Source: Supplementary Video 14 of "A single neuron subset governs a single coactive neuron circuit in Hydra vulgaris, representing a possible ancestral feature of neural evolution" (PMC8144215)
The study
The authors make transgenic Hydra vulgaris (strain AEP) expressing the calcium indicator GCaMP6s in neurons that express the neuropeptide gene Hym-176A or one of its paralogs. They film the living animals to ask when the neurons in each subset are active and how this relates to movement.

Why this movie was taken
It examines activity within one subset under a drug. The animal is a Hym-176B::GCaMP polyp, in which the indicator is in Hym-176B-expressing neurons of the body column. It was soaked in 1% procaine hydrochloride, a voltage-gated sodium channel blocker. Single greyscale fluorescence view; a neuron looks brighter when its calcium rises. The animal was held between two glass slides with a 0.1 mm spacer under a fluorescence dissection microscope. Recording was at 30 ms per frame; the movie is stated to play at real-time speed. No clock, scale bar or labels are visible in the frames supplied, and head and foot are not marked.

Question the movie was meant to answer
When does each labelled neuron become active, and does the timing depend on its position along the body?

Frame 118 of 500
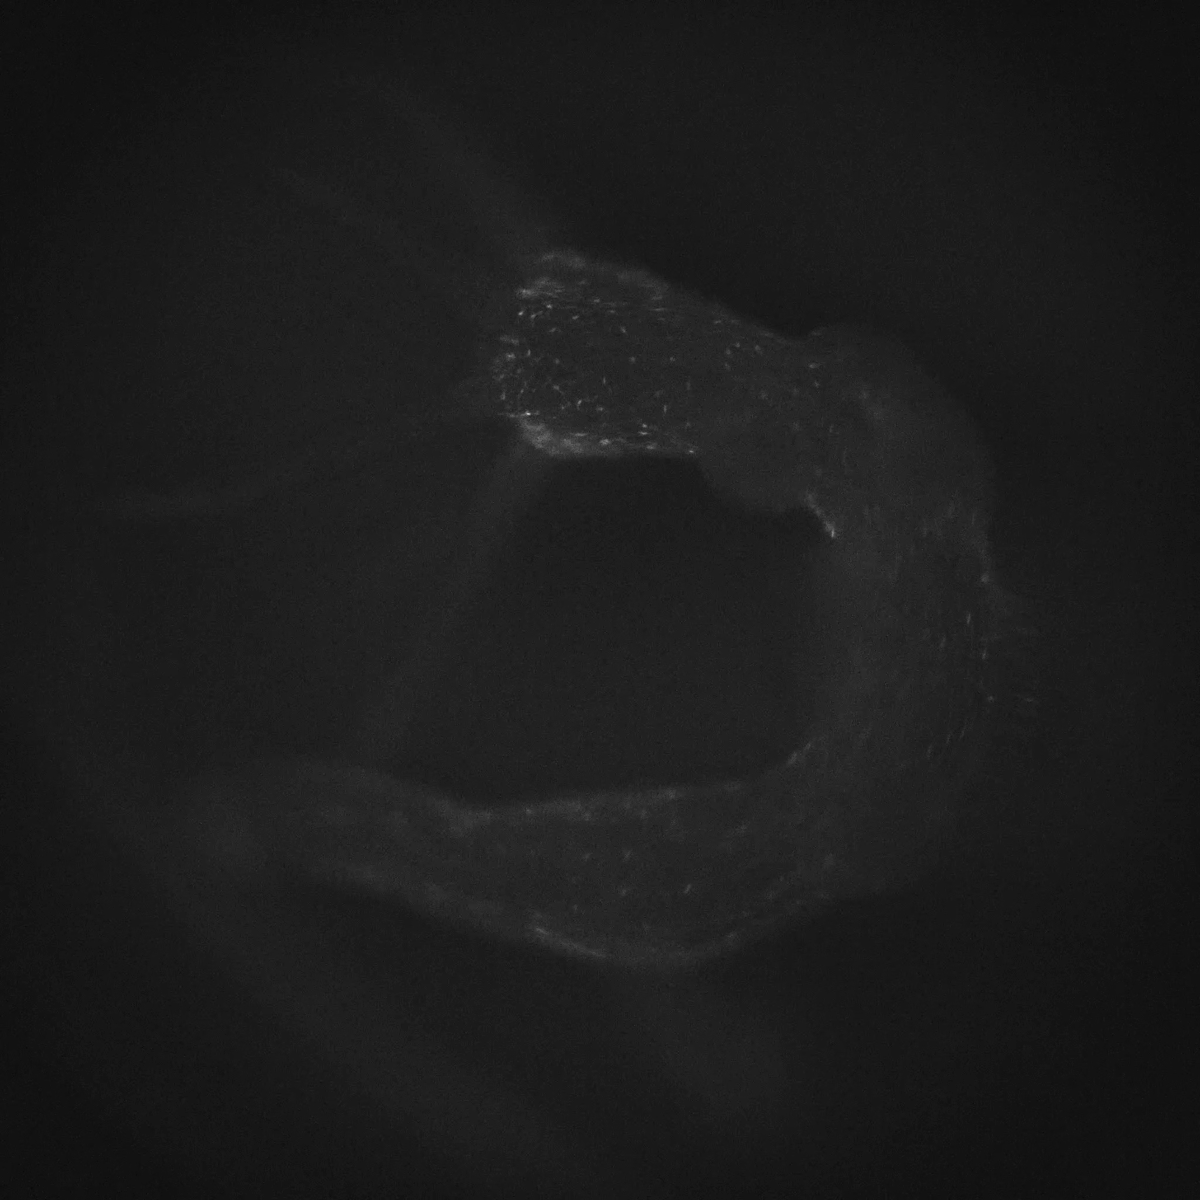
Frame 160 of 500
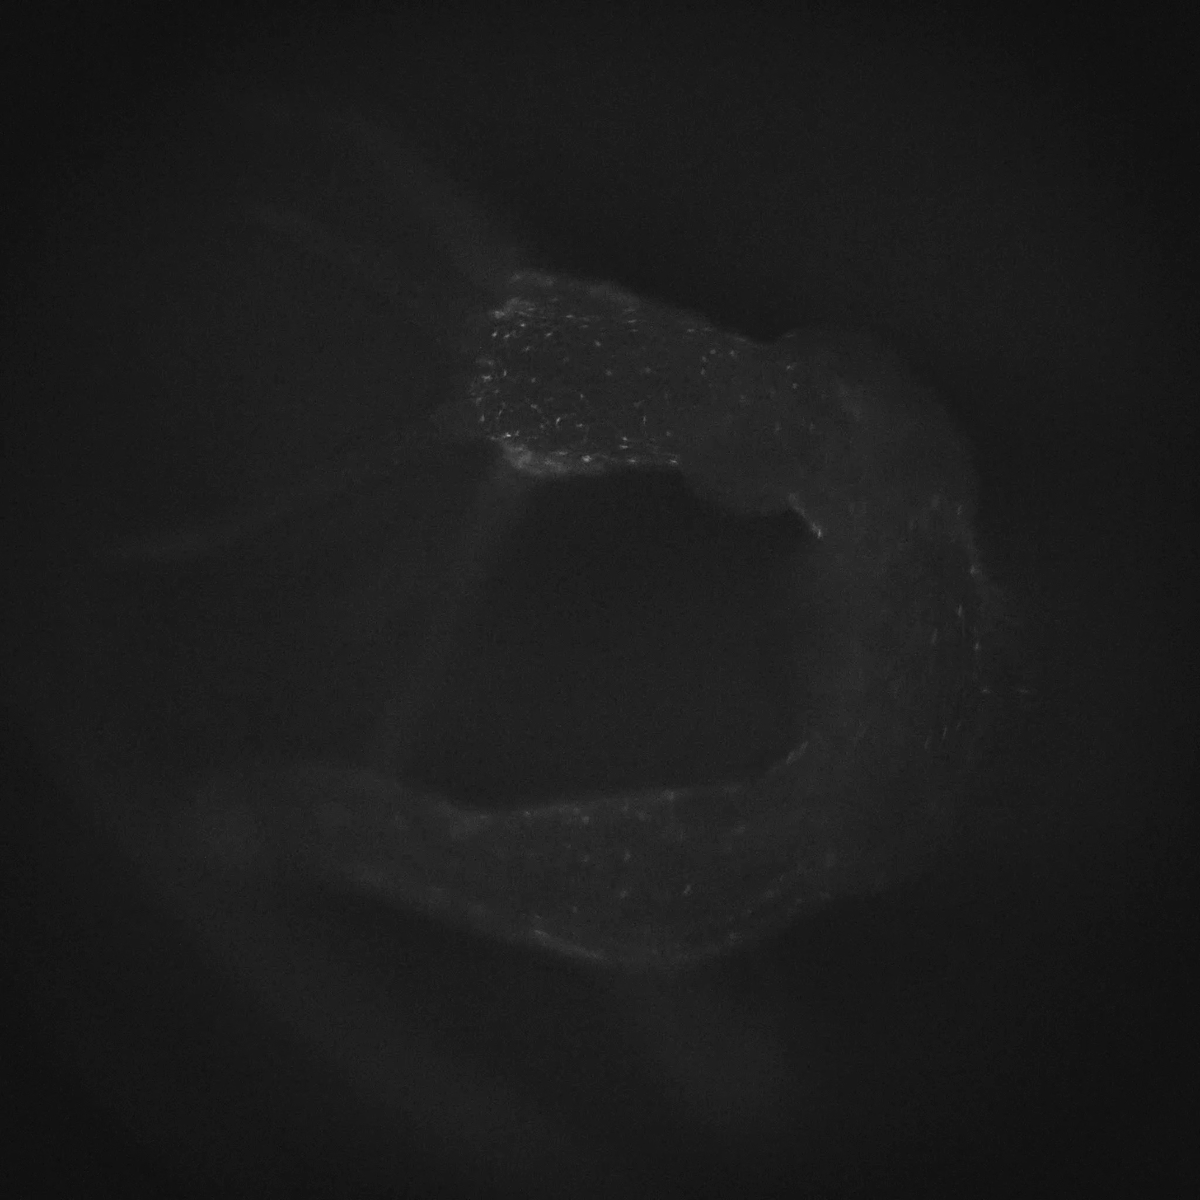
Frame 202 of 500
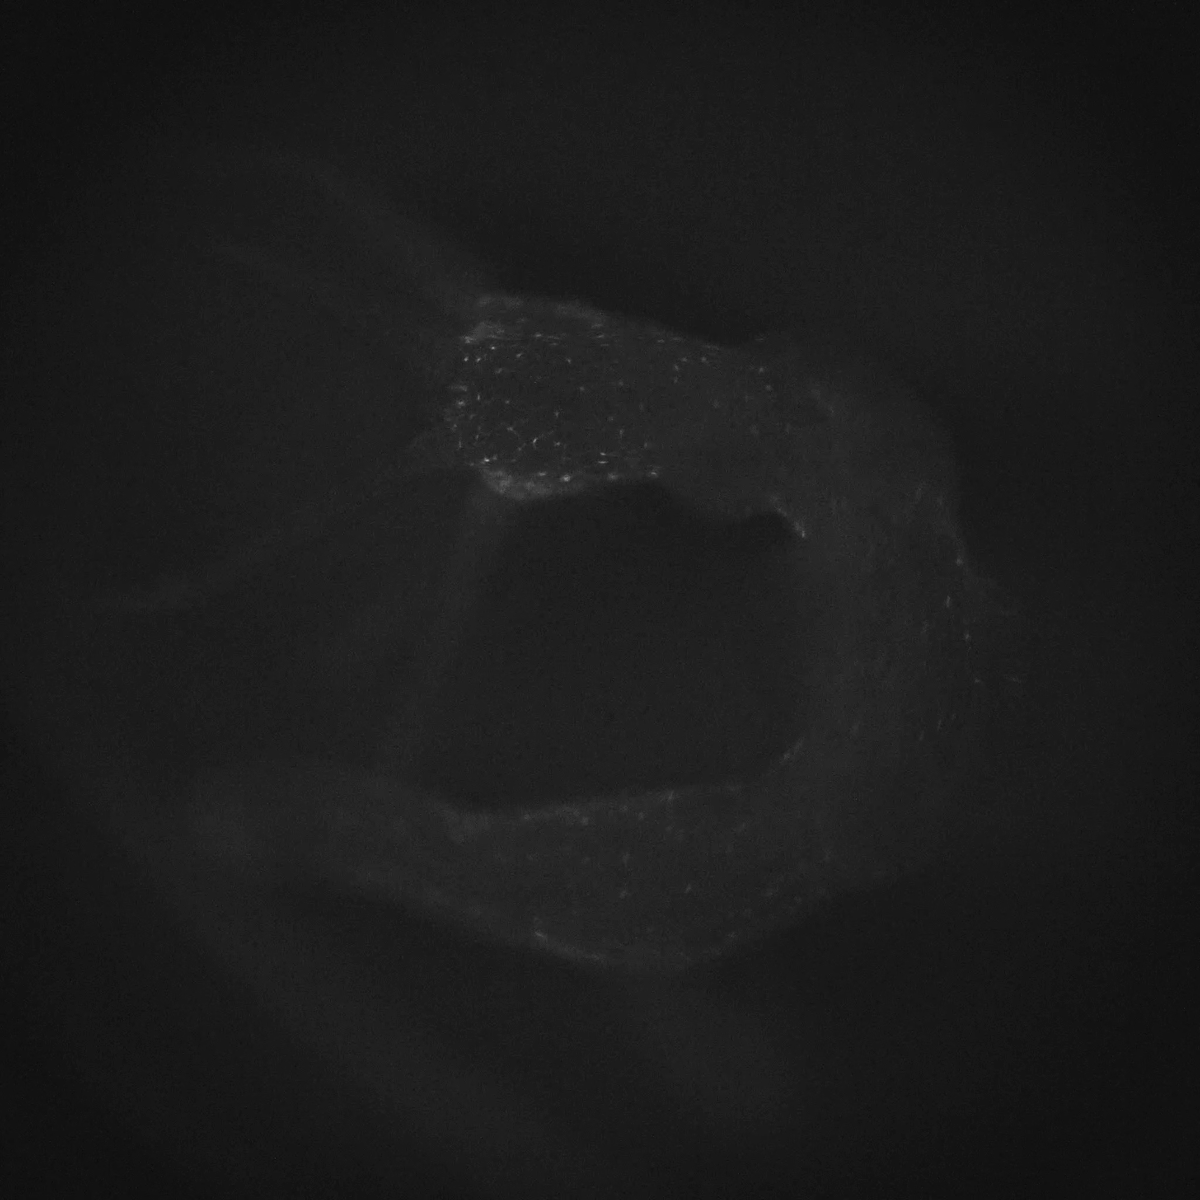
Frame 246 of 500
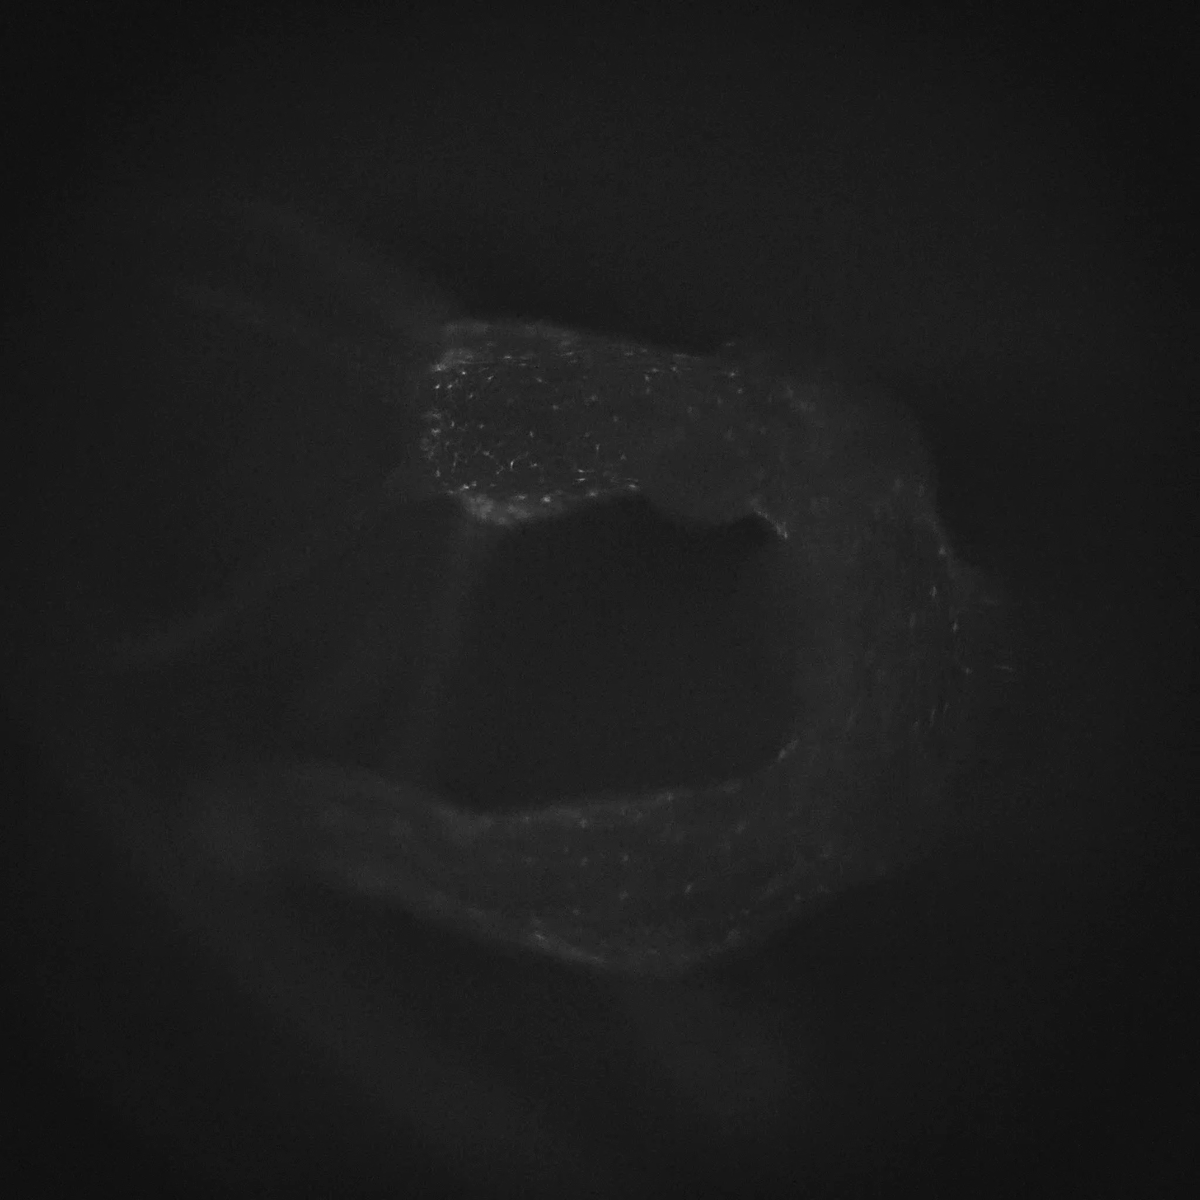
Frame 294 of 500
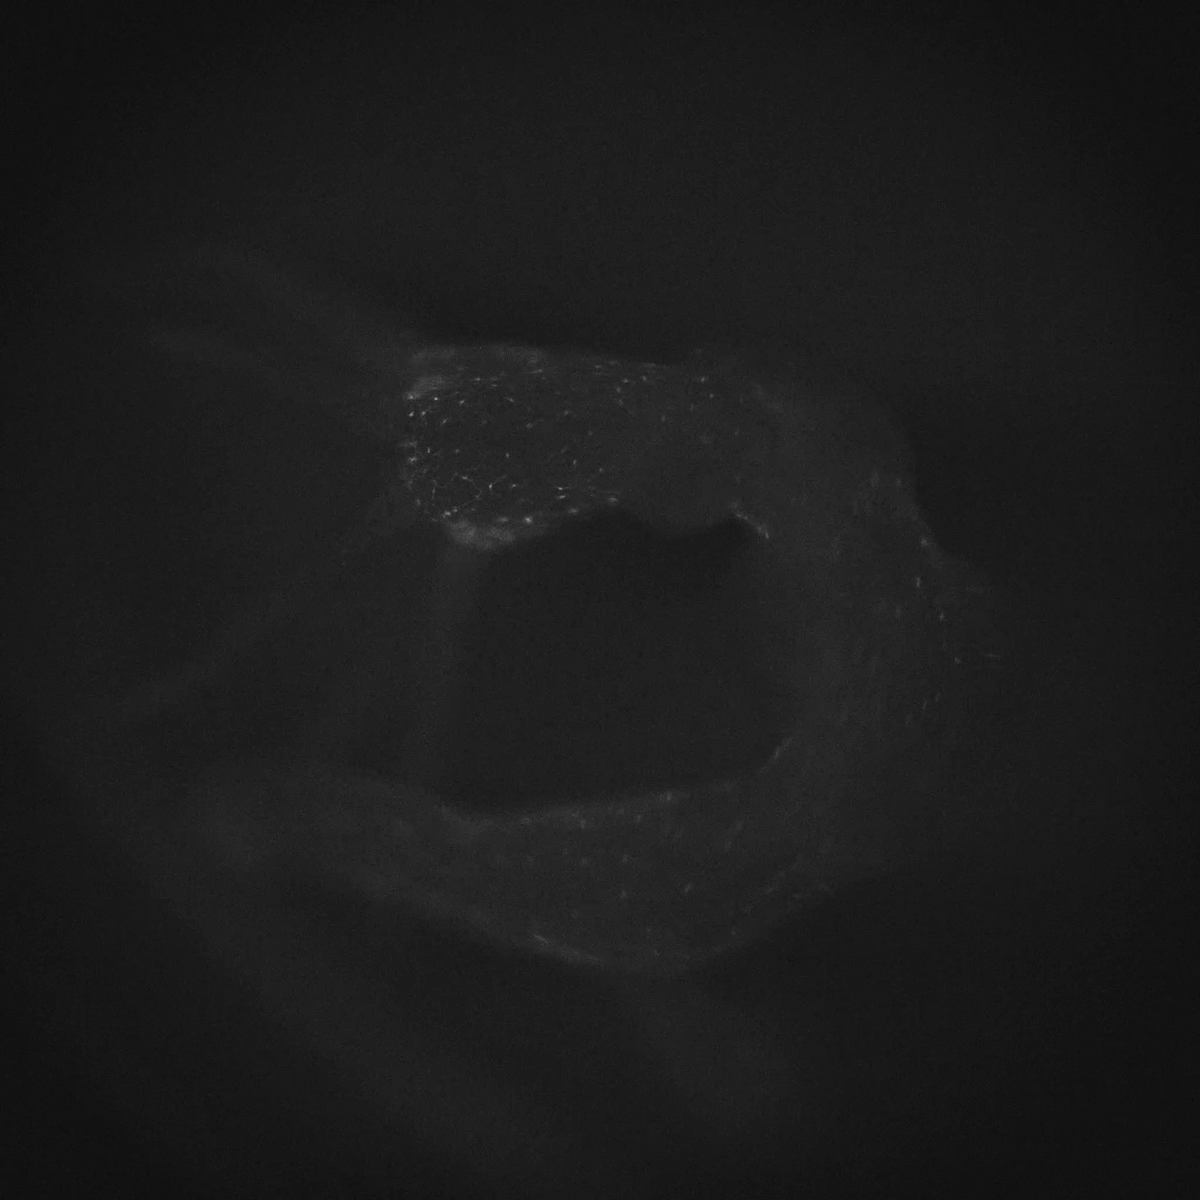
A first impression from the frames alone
Each volley sweeps from head to foot over about a quarter of a second under procaine. In four successive volleys the head-end neurons reach half-rise first (about frames 103, 204, 309, 417). The bend follows 2 to 4 frames later and the end of the far limb 7 to 8 frames later. Frame 420 catches one volley part-way, with the head end raised and the end of the far limb still low. A fixed order argues for one leading site and directional conduction rather than independent or shared simultaneous drive. My notes found a lag of at most about two frames with no consistent direction in the untreated animal (Video 7). Procaine may therefore slow conduction enough to expose an order that is normally hidden. That cause is inference, since the two animals differ in posture, magnification and possibly frame rate.

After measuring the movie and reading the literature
Nerve signal sweeps head to foot under procaine
In one Hydra soaked in procaine, all four complete bursts of nerve activity began just below the tentacles and reached the far end of the body about a quarter of a second later; the authors published this from the same movie, and whether procaine causes the delay is untested in the same animal.

In this procaine-treated polyp the Hym-176B neurons fire in volleys, and the question was whether each volley has an order along the body. It does, in 4 of 4 complete volleys of this one animal. The rise starts just below the tentacles and reaches the end of the far limb 7-9 frames later, about a quarter of a second. Onset follows position at rho 0.85-0.92 in blocks and 0.76-0.84 in tracked spots. Keyframe pulses, one of which falls on frame 420, do not explain it: two volleys away from any keyframe agree. Nor does late detection of dim cells.

Some measurements go against the first reader. The extreme head edge does not lead; it follows by about a frame. In the upper third the order is weak, and in one volley not significant. Most of the delay arises in the bend and far limb.

The cause is the weakest part. No animal was filmed before, during and after the drug, so slowing by procaine cannot be tested directly. Across the whole visible axis the untreated animal (Video 7) has a far smaller lag, -23 to +60 ms against about 260-400 ms. But it is also much shorter in view. Over the same 0.4 mm, its slopes are 133, -51, 74 and 124 ms/mm, against 107-189 here. Three of four overlap. That comparison therefore does not show slowing. What still favours it is a second procaine animal, Video 12, where the body column is head-first in 4 of 4 volleys and steep, though clear of zero in only 2. Video 13 is mixed, and Videos 10 and 11 moved too much to time. I put slowing at about 55%.

The source paper reports this result from this movie: a wave running from just below the head to the foot, slowed by procaine, plotted in Fig. 5C. Figures 3, 4 and S3 show the related body-to-foot lag. Fig. 4D marks a small body-first lag without drug in 5 of 6 spikes, although the text says the shift was not observed; with the tilt in Video 7, an order may exist untreated.

One leftover detail is that the inner margin of the far limb leads the outer in 4 of 4 volleys. It shrinks towards the end and is not repeated in Video 12, so it may belong to this animal's posture. The finding is sound as an observation, already published, and of low further interest.

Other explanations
1. No drug effect on speed; the long stretched body simply gives more distance (about 30%). For: distance-matched slopes overlap in 3 of 4 untreated volleys. Against: Video 12 is steeper per mm; one untreated volley runs the other way. My earlier argument against this rival, a two-fold length difference, was wrong: measured spans are 1.3 and 0.4 mm.
2. Common drive with position-dependent recruitment delay (about 15%). For: weak order in the upper third, steep beyond. Against: graded progress through bend and far limb. Needs cutting or local block; untested.
3. Compression, threshold or shutter artefact (about 2%). For: keyframe pulses, dim far limb. Against: volleys away from keyframes agree, weak amplitude dependence.
4. Blue light sets the head as leading site. For: the paper's light-activated neurons near the tentacle base. Concerns why the head leads; untested here.

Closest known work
Nearest: PMC8144215 (opened, source), same movie, same order, same interpretation. Left over: distance instead of cell number, the per-mm comparison with the untreated animal, and the inner-margin lead.
PMC8324302 (opened, passages): hypostome proposed as integration point informing the peduncle; cites Szymanski & Yuste 2019 for calcium running foot to hypostome in contraction, the opposite direction. No procaine seen.
PMC10942621 (opened, passages): Hym176B cells form a continuous net; CB neurons described as firing simultaneously, via gap junctions.
PMC3882753 (opened, passages): places the contraction pacemaker in peduncle innexin-2 neurons, the opposite end.
PMC7452734 and PMC11452936 (opened, passages): contraction-burst activity and synchrony; no axial delay seen.
A search for procaine in Hydra found no other paper; absence from this search is not proof.

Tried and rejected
Fixed-pixel maps for the head limb: drift stripes. Keyframe and amplitude artefacts as cause: rejected. One constant speed over the axis: rejected, slope lower in the upper third in 4 of 4 volleys. Untreated contrast as proof of slowing: withdrawn after distance matching. Video 13 as a replicate: 18-30 blocks, rho -0.08, 0.66, 0.29, 0.11. Timing Videos 10 and 11 by fixed regions: spoiled by movement.

